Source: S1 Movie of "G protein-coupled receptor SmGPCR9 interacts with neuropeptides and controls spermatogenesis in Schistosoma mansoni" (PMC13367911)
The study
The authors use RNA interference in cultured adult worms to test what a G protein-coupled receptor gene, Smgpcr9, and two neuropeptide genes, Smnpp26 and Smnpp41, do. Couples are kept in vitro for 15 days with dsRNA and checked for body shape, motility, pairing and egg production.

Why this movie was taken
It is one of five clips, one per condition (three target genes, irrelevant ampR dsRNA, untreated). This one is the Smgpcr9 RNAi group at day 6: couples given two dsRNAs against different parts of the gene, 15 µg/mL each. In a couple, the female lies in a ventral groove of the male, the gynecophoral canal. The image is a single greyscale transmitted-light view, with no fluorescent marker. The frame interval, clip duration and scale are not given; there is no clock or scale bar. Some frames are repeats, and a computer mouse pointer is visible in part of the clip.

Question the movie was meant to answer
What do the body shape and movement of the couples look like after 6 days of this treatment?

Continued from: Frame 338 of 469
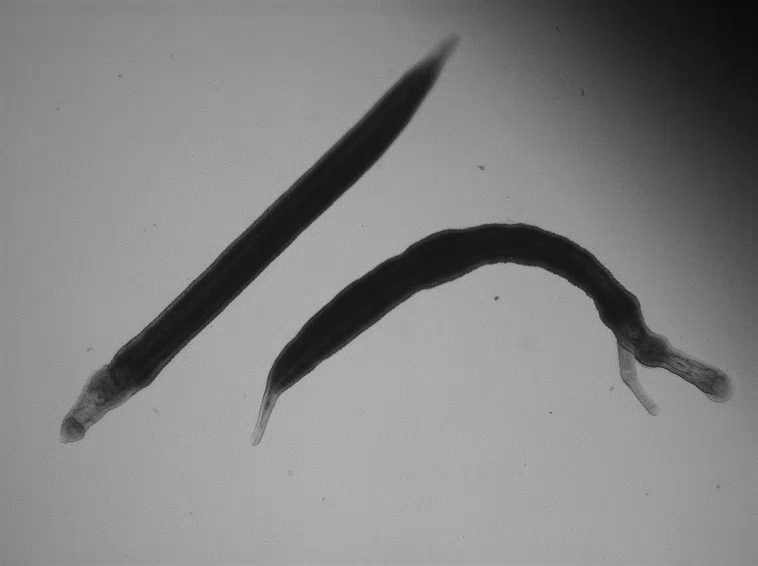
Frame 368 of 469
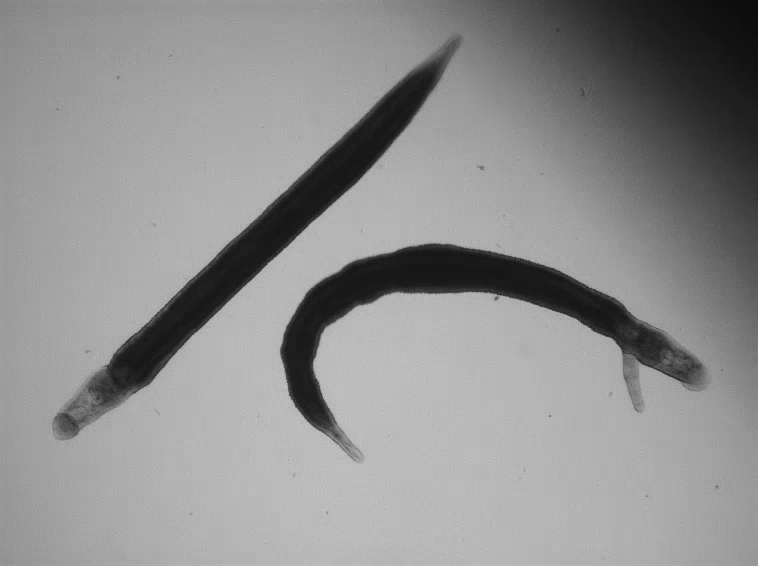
The second worm moves its bend tailward: the front and middle of its trunk straighten while its rear curls tightly toward the process-bearing side. Inner-flank longitudinal muscle is probably relaxing in front as it contracts further back, continuing the tailward spread seen before. The tail swings quickly, nearly pauses, then sweeps inward again.

Trunk thickness also redistributes. The rear becomes slimmer while the part ahead of it widens, as if circular muscle squeezes the rear and pushes soft tissue forward, though rolling could contribute. The forebody abruptly shortens and thickens around mid-interval, then draws back more slowly, consistent with longitudinal contraction there. As it thickens, the ventral sucker at its base no longer stands out as a separate bulge.

The pale tail now tapers more smoothly out of the trunk, as if its circular muscle has eased near the base. The female's forebody swings tailward and then part-way back, still moving independently of his retracting head. The first worm extends its forebody slightly, with its trunk almost still.

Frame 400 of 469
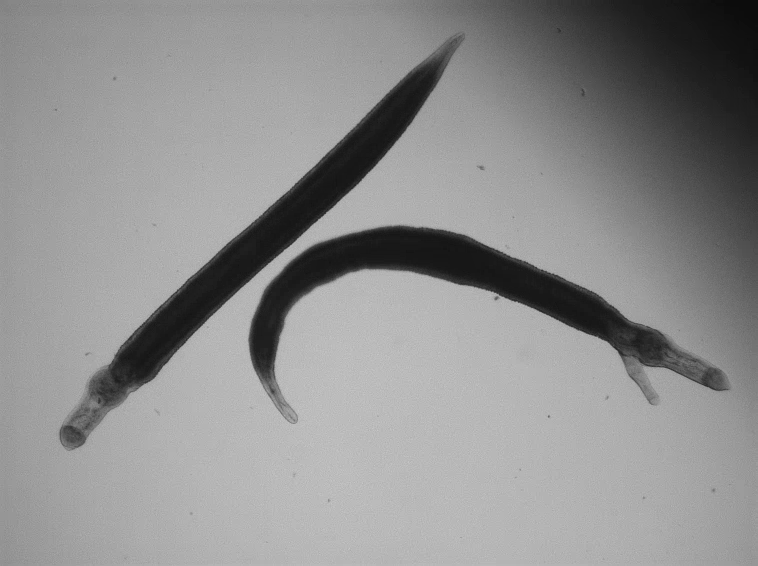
The second worm tightens its rear curl, briefly holds it, then releases it, so the tailward-shifted bend is also reversible. Its rear first swings quickly inward until the tail points back toward the head, probably through inner-flank longitudinal contraction. After a near-pause, the curl opens into a broad arch, fastest at the end. The lumpy trunk outline smooths as the curl opens, suggesting that surface folds thrown up by contraction are stretched flat as longitudinal muscle yields and the trunk lengthens.

The forebody slims and extends again late, probably by circular squeezing, and the ventral sucker stands out once more at its base. The female's forebody had already swung headward early, again independently of that extension. The male's pale tail now runs smoothly into a slimmer rear trunk.

The first worm's forebody also becomes a narrower tube with a swollen base, probably where its own ventral sucker lies, while its trunk hardly moves.

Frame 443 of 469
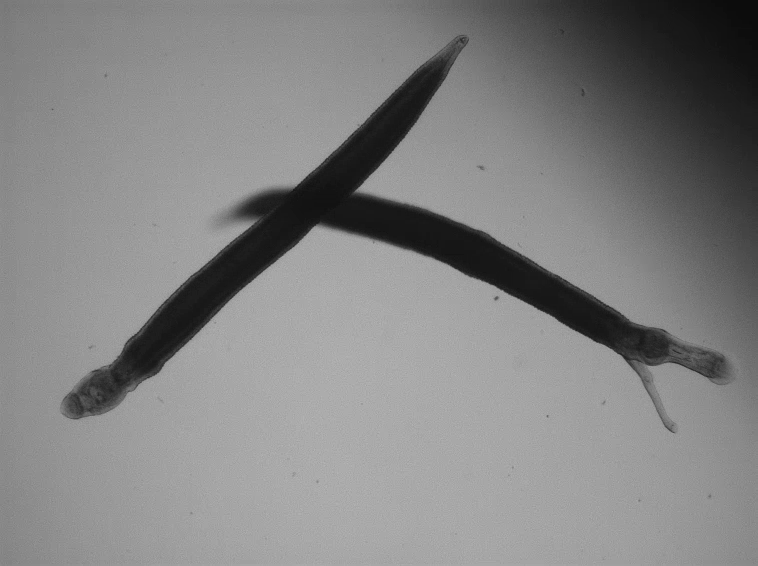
The second worm releases its rear arch almost completely, returning to the nearly straight trunk it has adopted repeatedly. Its rear swings away from the process-bearing side, quickly at first and slowly near the end, as inner-flank longitudinal muscle probably yields, perhaps with opposite-flank pull. The tail blurs, passes across the neighbour and emerges beyond it. The neighbour is neither dented nor dragged, again favouring different depths.

During the early swing the second worm's forebody stretches further, by about a quarter or more, into a very thin tube that reaches the edge of the field near frame 416; then it shortens. The female's forebody turns tailward, then headward, and lengthens throughout to roughly one and a half times its starting length while thinning. Both stretch at first, but she goes on extending as he retracts, which supports separate control. A small knob on one flank of her forebody could be her ventral sucker.

The first worm bends its narrow forebody toward its neighbour's side, pauses, then quickly swings it back and contracts it into a rounded bulb. Its trunk stays nearly still, so its activity remains mostly anterior.

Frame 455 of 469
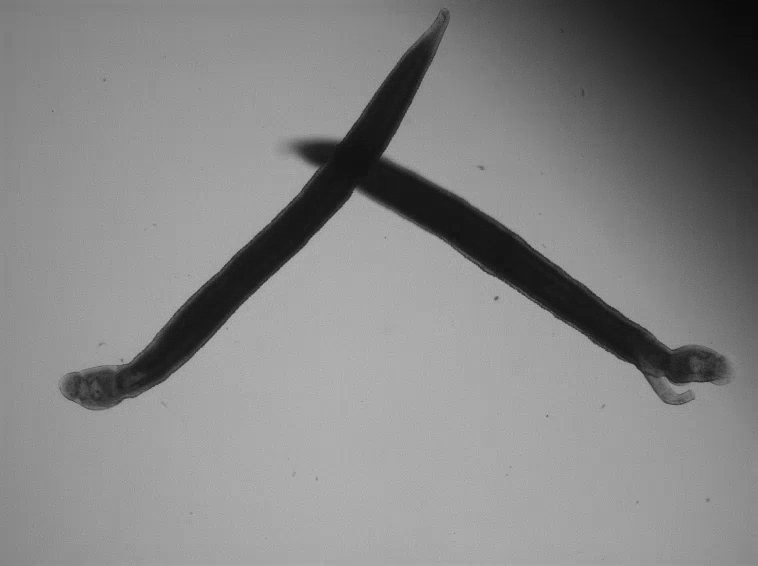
The second worm pulls its body up toward its oral sucker, the clearest step-like advance so far. Its forebody shortens into a rounded bulb, drawing the ventral sucker forward, while the oral sucker hardly moves. The trunk front and blurred tail both shift headward with little change in trunk length. Forebody longitudinal muscle is probably shortening against an oral sucker that grips or rests on the dish, though grip itself is not visible. The rear keeps swinging outward until the arch is nearly gone.

The female's forebody reverses its long stretch, becoming shorter and thicker, then hooks its free end headward. It now shortens together with the male's, so the two forebodies have no fixed relation in length.

The first worm keeps its forebody bulbous and turns it slightly, while its trunk lengthens a little and develops a bend where the bodies cross, clearest at the end. The bulge points toward the second worm's head, the direction of that worm's shift. Dragging by contact is therefore possible, weakening the earlier depth-separation reading, but active bending would look similar.

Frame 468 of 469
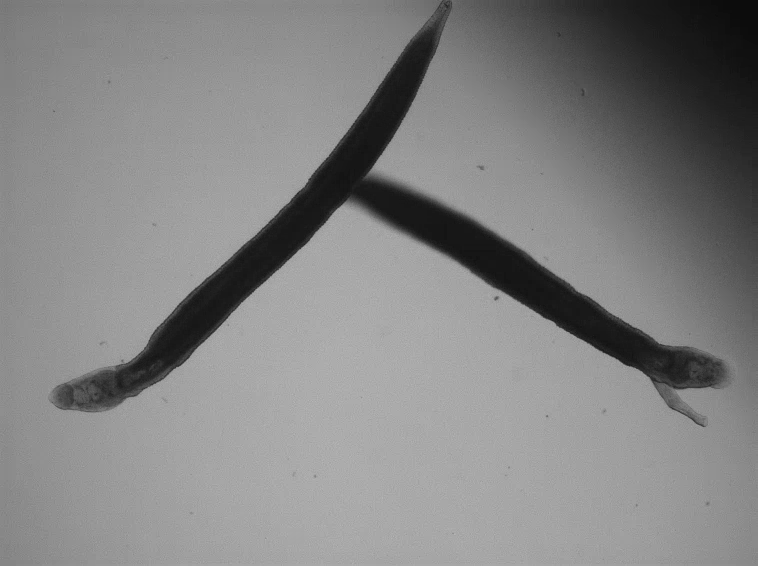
The second worm draws its tail back across its neighbour until none shows beyond it. Its rear first swings slightly further outward, then returns toward the process-bearing side. Trunk longitudinal muscle may be shortening, but growing rear blur means tilt exaggerates the effect. The forebody changes little, so the last step-like pull does not become a crawl.

The female's forebody unhooks and straightens, becoming slimmer, without matching movement of his head, so it is still moving independently and the couple still looks joined.

The first worm's forebody lengthens out of its bulb, its oral sucker moving forward, as circular squeezing would do. Its trunk bend persists and spreads rearward into a smooth arch as the other tail slides back, so active bending now seems likelier than dragging, though hidden contact is possible.

At day 6 these worms end long and extended, with the second worm's one tight rear curl fully released; they bend and stretch regionally with little travel. Worms in the untreated and ampR companion clips look similarly long and bend in similar ways, so nothing here points to a clear defect of shape or movement. No egg is evident in the field.

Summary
Schistosomes move by setting circular muscle, which slims and lengthens the soft body, against longitudinal muscle, which shortens or bends it. In isolated schistosome muscle fibres the flatworm neuropeptide YIRFamide triggers contraction, probably through a G protein-coupled receptor (PMC2919380). No clock is shown, so times are frame numbers.

Two thick worms, probably males, start extended (frame 1). The first folds sharply at mid-trunk (about frames 22–32) and releases the fold by frames 47–68. From then on it acts mostly with its forebody, and its trunk bends gently at the end. The second carries a pale process just behind its ventral sucker, most likely a female's forebody leaving the canal. It repeatedly bends toward that ventral side and straightens (frames 34–68 and 131–230). Its strongest flexion begins near frame 310 and travels tailward into a tight curl by frames 368–390, which opens by frame 400 and is almost gone by frame 443. Both forebodies stretch into tubes and contract into bulbs, often while the trunk is still. The second worm's trunk is drawn toward its oral sucker most clearly at frame 455, but neither worm crawls away. Muscle is inferred from shape; neither it nor Smgpcr9 is visible.

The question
At day 6 the bodies are long, slender and mostly extended (frames 1, 104, 230, 468), with intact-looking outlines. The worms remain motile: they bend, curl and release (frames 34–68, 310–443), and their forebodies extend and retract (frames 230–258, 400–468). They are neither paralysed nor locked in one posture, and they travel little. The untreated and ampR companion clips show similarly long worms with the same bends, thin forebody tubes and pale tails, whereas worms in the Smnpp26 clip stay thick and curled, often coiled. So this clip shows no obvious change of shape or movement, though it cannot exclude a subtle one.

The second worm looks paired throughout; no female is evident on the first. No egg is evident in this field, while roughly ten to twenty-five lie in each control field. That hints at fewer eggs, but fields, number of couples and time since the last medium change are unknown. Without a scale or frame interval I cannot compare length or speed, and two worms in one clip cannot show what Smgpcr9 loss does.

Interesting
1. Forebody and trunk often move separately (frames 187, 201, 318), so they may receive distinct motor commands. In other trematodes, the region ahead of the ventral sucker has extra muscle groups thought to give it diverse movements (PMC4571110). I am confident of the movement, less so of the cause. Test: track curvature in both regions across all five conditions, and map Smgpcr9 transcripts alongside nerve and muscle markers.

2. The second worm's forebody stretches between its two suckers and shortens again (frames 310–368, 400–455). The ventral sucker stands out as a bulge when the tube is thin and is drawn forward when it shortens at frame 455. This could be part of a crawling step that is not completed because the hind grip is missing. I am moderately sure of the shape change and guessing about grip. Test: image from the side to see which sucker holds the dish.

3. The female's forebody kinks, lengthens and shortens independently of the adjacent male head (frames 230, 310, 338, 443–468). Her position, small terminal cup and the similar females in the ampR and Smnpp41 clips make the identification strong, though her body inside the canal is hidden. Each partner seems to move its own head while the pair stays joined. Test: focus through the process at higher magnification for both suckers and the gut, and compare how far females protrude across conditions.

